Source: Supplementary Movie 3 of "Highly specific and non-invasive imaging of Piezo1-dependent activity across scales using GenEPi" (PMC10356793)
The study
The authors build GenEPi, a low-affinity green calcium indicator (GCaMP) fused by a short linker to the C-terminus of human Piezo1, a stretch-activated ion channel. It is meant to brighten when calcium enters through the channel. They test it in cultured cells, mouse stem cell-derived cardiac tissue and zebrafish.

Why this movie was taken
It is part of the test in multicellular tissue. Mouse embryonic stem cells carrying doxycycline-inducible GenEPi were differentiated for about 10 days into microtissues containing mainly cardiomyocytes and other mesodermal cells. Filmed here are GenEPi-expressing cells inside a non-dissected, spontaneously beating patch; no drug is mentioned. Single panel. Colour is fluorescence relative to baseline (F/F0; baseline is the average of the first five frames), on a bar from 0 (black) through purple and orange to 4 (pale yellow). The printed clock runs from 0 to 2 s; the frame interval is not stated. Scale bar 5 µm according to the movie description. Tissue movement can also alter the signal.

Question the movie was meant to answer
Does the GenEPi signal change over time in cells within beating tissue, and if so, where and with what timing?

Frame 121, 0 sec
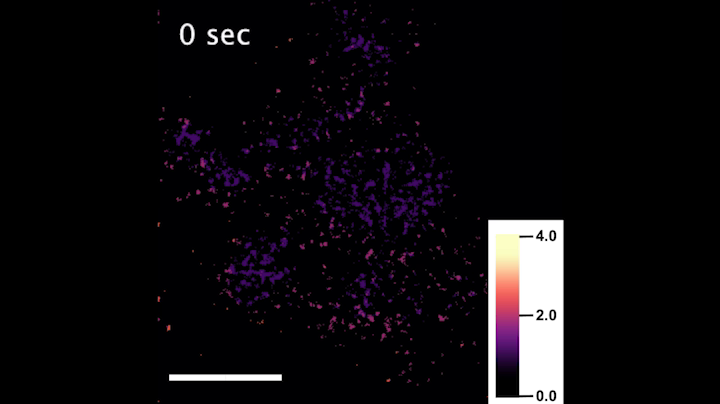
This patch of mouse stem cell-derived tissue contains cardiomyocytes that beat without a nerve or pacing electrode. In such cells generally, spontaneous depolarisation opens L-type calcium channels, the entering calcium releases more from the sarcoplasmic reticulum, and the myofilaments shorten. Gap junctions pass excitation on, and each contraction pulls on neighbouring membranes. That pull could open Piezo1, a trimeric cation channel gated by membrane tension. GenEPi places its GCaMP at the channel's cytosolic C-terminus, near the pore exit, and its low affinity should favour the concentrated calcium there over the cell-wide transient of each beat. The experiment asks whether the reporter brightens during beating, and where, although a strong cytosolic transient might also contribute.

At this moment the GenEPi-expressing cells show no coordinated calcium rise. Several patches, the largest near the centre, sit close to a ratio of 1, while isolated specks between them approach 2. Those specks are probably noise where baseline fluorescence is low, though brief local channel activity cannot be excluded. Because this frame is part of its own baseline, a ratio near 1 is expected and does not prove that the tissue is relaxed or that Piezo1 is closed.

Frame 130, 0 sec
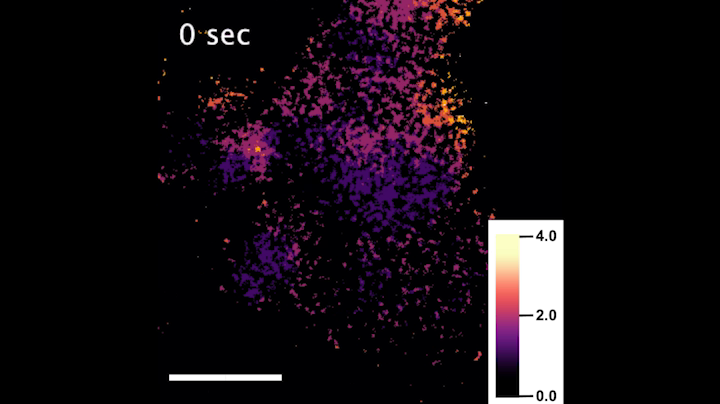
The tissue has probably begun a beat: after staying near baseline, GenEPi fluorescence rises about 0.4 s into the recording, within one image interval (about 0.14 s). The rise is uneven. The upper border of the central patch and the tissue above reach about 2 and the outer margin about 3, while the lit area of the central patch roughly doubles without leaving the level near 1. The map shows ratios in coarse steps, so a smaller calcium rise there could go unseen.

Contraction could be loading membranes unevenly and opening Piezo1 where strain is greatest, letting calcium reach the tethered GCaMP. The cytosolic transient of the same beat could contribute too, but would more readily explain a rise throughout each cell.

Movement is a serious alternative, because the tissue visibly shifts. The small cluster opposite the outer margin is displaced about 1.8 µm toward the tissue above, carrying a hotspot, and its farther neighbour about 2 µm, leaving its resting place dark. The highest ratios lie almost entirely where there was no signal at rest, as expected if contraction carries fluorescent tissue into formerly dark space. This rise fits a beat, but does not by itself show channel opening.

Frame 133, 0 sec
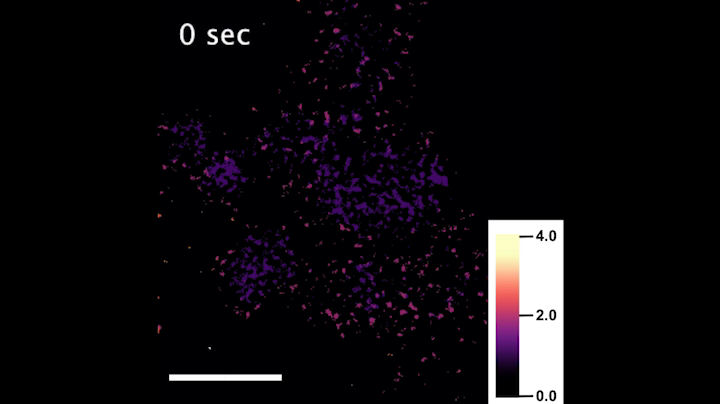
The tissue has relaxed from its first signal rise, probably at the end of one beat. GenEPi is back near a ratio of 1 in the central patch and its neighbours, and the outer margin that reached about 3 and the small hotspot have both gone dark. The rise occupied a single image, so it lasted less than about 0.3 s: a brief transient rather than sustained calcium loading.

If Piezo1 opened, falling membrane tension would let it close. Inactivation could shorten the influx further, although Piezo1 inactivates slowly in undifferentiated mouse embryonic stem cells (PMC6128688). Calcium near the pore would then disperse, and the low-affinity GCaMP would probably release it quickly. SERCA and sodium-calcium exchange end the cytosolic transient, but in related mouse stem cell-derived cardiomyocytes it lasts about 0.2 s at half height (PMC6042741), so so complete a return within one image interval leaves it little room for a tail.

Movement remains a strong alternative: both displaced clusters lie within about 0.2 µm of their resting places again, as expected if relaxing tissue slides back. The baseline is the mean of the first five images. If the clip shows those five, it includes this beat, which would hold the peak ratio down and place resting tissue slightly below 1. The reversal supports a beat, but not a specific calcium source.

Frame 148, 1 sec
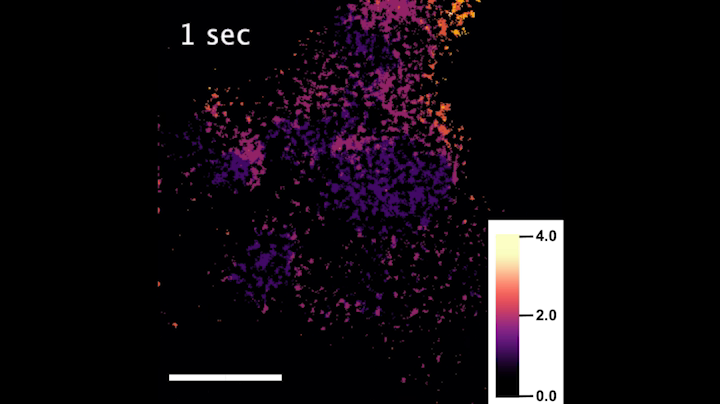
The tissue has probably started a second beat. After five quiet images GenEPi rises again, about 0.8 s after the first rise, so the cells may be cycling rather than flickering at random. In such young cardiomyocytes generally, pacemaker currents and sarcoplasmic reticulum calcium release help bring the membrane back to threshold between beats (PMC6042741). In the image just before the rise, a few spots brighten at the opposite lower margin, an early sign of moving tissue or of local activity.

The sites repeat but the response is smaller. The upper border of the central patch and the tissue above reach about 2 and the outer margin about 3, yet the area at 2 or more is about a quarter smaller than in the first rise and the area at 3 or more over 40% smaller. Recurrence at the same sites would fit Piezo1 opening wherever each contraction strains membranes most, and argues against noise.

Repeated movement would recur just as faithfully, and it too is smaller: the small cluster is displaced about 1.1 µm, against 1.8 µm before. It is now split, near 2 on the side facing the central patch and near 1 on the other, as if it had slid toward formerly dim space. Signal and displacement falling together favours a motion contribution; the calcium source remains unresolved.

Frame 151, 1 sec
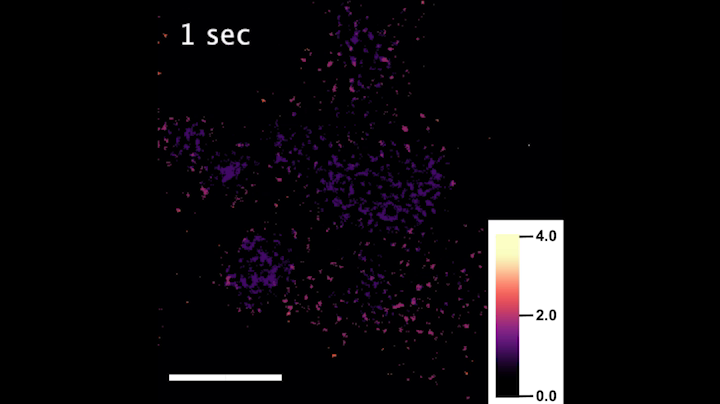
The tissue has relaxed from its second beat, and GenEPi has again reset to baseline. The upper border and tissue above the central patch fall from about 2 to near 1 or below display, and the outer margin loses its signal near 3. Both changes are complete within one image interval, about 0.14 s, so this transient was as brief as the first. No elevated signal carries over, suggesting that any calcium reaching the reporter is cleared before the next beat. If Piezo1 supplied it, enough channels had recovered from inactivation to open again; the smaller second rise could mean incomplete recovery, but it also matches the smaller displacement, and with one image per beat it may simply reflect a different moment of the contraction.

Relaxation also restores what contraction removed: the cluster at the far flank, displaced about 1.6 µm and leaving its resting place dark during the beat, is distinct again near 1, and the small split cluster is uniformly near 1. Opposite changes at opposite flanks strengthen the case that movement contributes. The specks near 2 below the central patch are somewhat fewer but within their resting range, so they are probably noise rather than beat-driven channel activity.

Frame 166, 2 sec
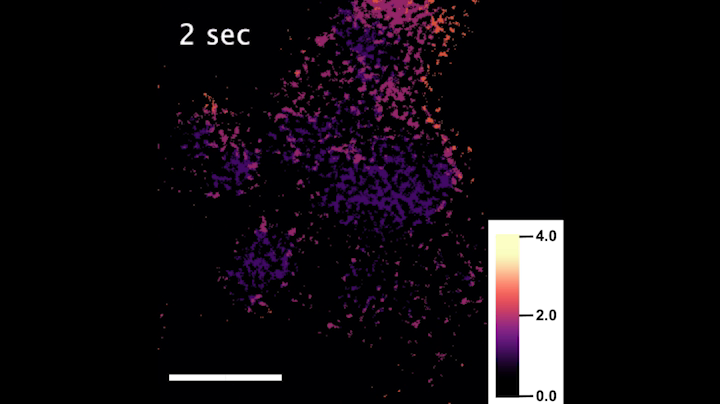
The tissue has probably begun a third beat: GenEPi stays near baseline through the quiet interval, then jumps as the clock reaches 2 s, again about 0.8 s after the last rise. That is roughly 70 to 75 beats per minute, regular to within an image interval. The response has weakened regionally. The area at 2 or more is about 44% below the first rise, the outer margin near 3 has shrunk to scattered spots, and the upper border of the central patch is mostly near 1, while the tissue at the uppermost edge of the field still reaches about 2. The small cluster moves only about 0.8 µm and stays mostly near 1; the spots near 3 beyond it belong to the leading edge of its farther neighbour, which has moved about 1.4 µm.

Just before this rise, the opposite lower margin brightened to about 3 and then darkened, and the lower cluster had already shifted by about 0.7 to 0.9 µm while the upper two had not. Contraction was therefore probably caught at its start, in the lower tissue first. Gap-junction conduction across this roughly 15 µm field should take milliseconds or less and cannot explain the delay, though a slow intracellular calcium wave, near 0.1 mm/s in damaged adult heart cells (PMC9842683), could. Since each beat is sampled once, the weakening may reflect a different phase of the movement rather than falling channel activity.

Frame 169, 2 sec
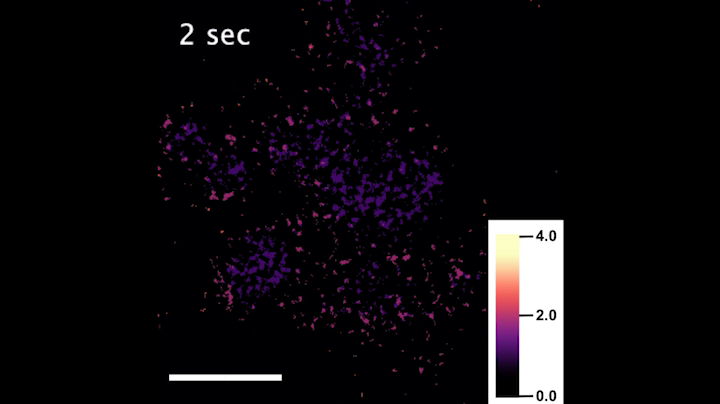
The tissue has relaxed from its third beat, and GenEPi resets once more: the outer margin loses its scattered signal near 3, the tissue above the central patch falls from about 2 to sparse patches near 1, and the lit area of the central patch roughly halves. The fall again fits within one image interval, and the signal stays low in the three images that follow. Three rises and three returns show that the reporter follows each cycle without visible calcium build-up, so any clearance keeps pace with this beating rate.

Relaxation also returns the small cluster and its farther neighbour to their resting places, and the farther one loses its bright leading edge. Specks near 2 below the central patch, sparse during the rise, return to their usual resting density; some probably reflect shifting tissue and the rest noise.

The movie therefore supports repeated, regional signal changes timed to movement of the tissue, weaker over the three cycles as sampled. Separating Piezo1 influx from cytosolic calcium and motion would need a calcium-insensitive reference and channel inhibition.

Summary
Spontaneously active cardiomyocytes probably drive this tissue through repeated contractions. In such cells generally, depolarisation admits calcium, sarcoplasmic reticulum release amplifies it, and the shortening myofilaments pull on membranes. That pull could open Piezo1, whose calcium would bind the tethered, low-affinity GCaMP.

GenEPi began near its baseline ratio of 1, then rose and fell in three cycles, at about 0.4, 1.2 and 2.1 s. Successive rises were about 0.8 s apart, roughly 70 to 75 beats per minute, and each lasted less than about 0.3 s. The tissue above the central patch reached about 2 and the outer margin about 3, while most of the patch stayed on the level near 1 with more of its area lit. Each return was nearly complete, with no visible build-up, but successive rises covered less area, the third about 44% less than the first at a ratio of 2 or more.

Piezo1 closure, calcium dispersal and pumping could all produce this reset. Cell clusters also moved by up to about 2 µm with each rise and slid back afterwards, so tissue moving into formerly dim space probably contributes to the highest ratios.

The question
The movie answers partly. GenEPi signal clearly changes over time: one image in each second shown (late at 0 s, early at 1 s and early at 2 s) has a rise above the central patch and at the outer margin, with changes at the displaced small clusters, and the images around it show the low state. Timing is repeated and brief. The clock ticks imply about 0.13 to 0.14 s per image, enough for the cycle length and an upper limit on duration, but with one image per rise the shape, peak and delay after contraction cannot be measured.

Location is less certain, because the strongest changes lie where there was almost no signal at rest and movement distorts F/F0. If the clip shows the five baseline images, they include the first rise, so ratios are not referred to purely resting tissue. The beat itself is inferred from shifting tissue. Without a motion reference or Piezo1 inhibition, the movie cannot assign the signal to channel opening.

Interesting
First, the central patch stays near 1 while its neighbour doubles. If the scale bar is right, these regions are only micrometres wide and may lie within one or two cells. A bulk cytosolic transient should spread more evenly, so local influx is possible, but so is motion, and the coarse steps of the map could hide a smaller rise in the patch. Confidence is low; co-imaging a red cytosolic calcium indicator and a calcium-insensitive membrane marker would test it.

Second, signal and displacement shrink together: the small cluster moved about 1.8, 1.1 and 0.8 µm in the three rises while its brightening faded. Less strain would open fewer Piezo1 channels, but less displacement would also produce less false brightening, which is probably the simpler reading. Motion-corrected ratio imaging with strain mapping would separate them.

Third, the weakening may not be biological. Before the third rise the lower cluster had already shifted and the lower margin had brightened, and a fainter brightening there preceded the second, so sampling may have drifted through the contraction. Incomplete recovery of Piezo1 from inactivation is an alternative. Confidence is low; imaging at tens of images per second would settle the phase, faster pacing would test recovery, and blebbistatin should abolish both contraction-driven opening and motion, so a marker remains necessary.

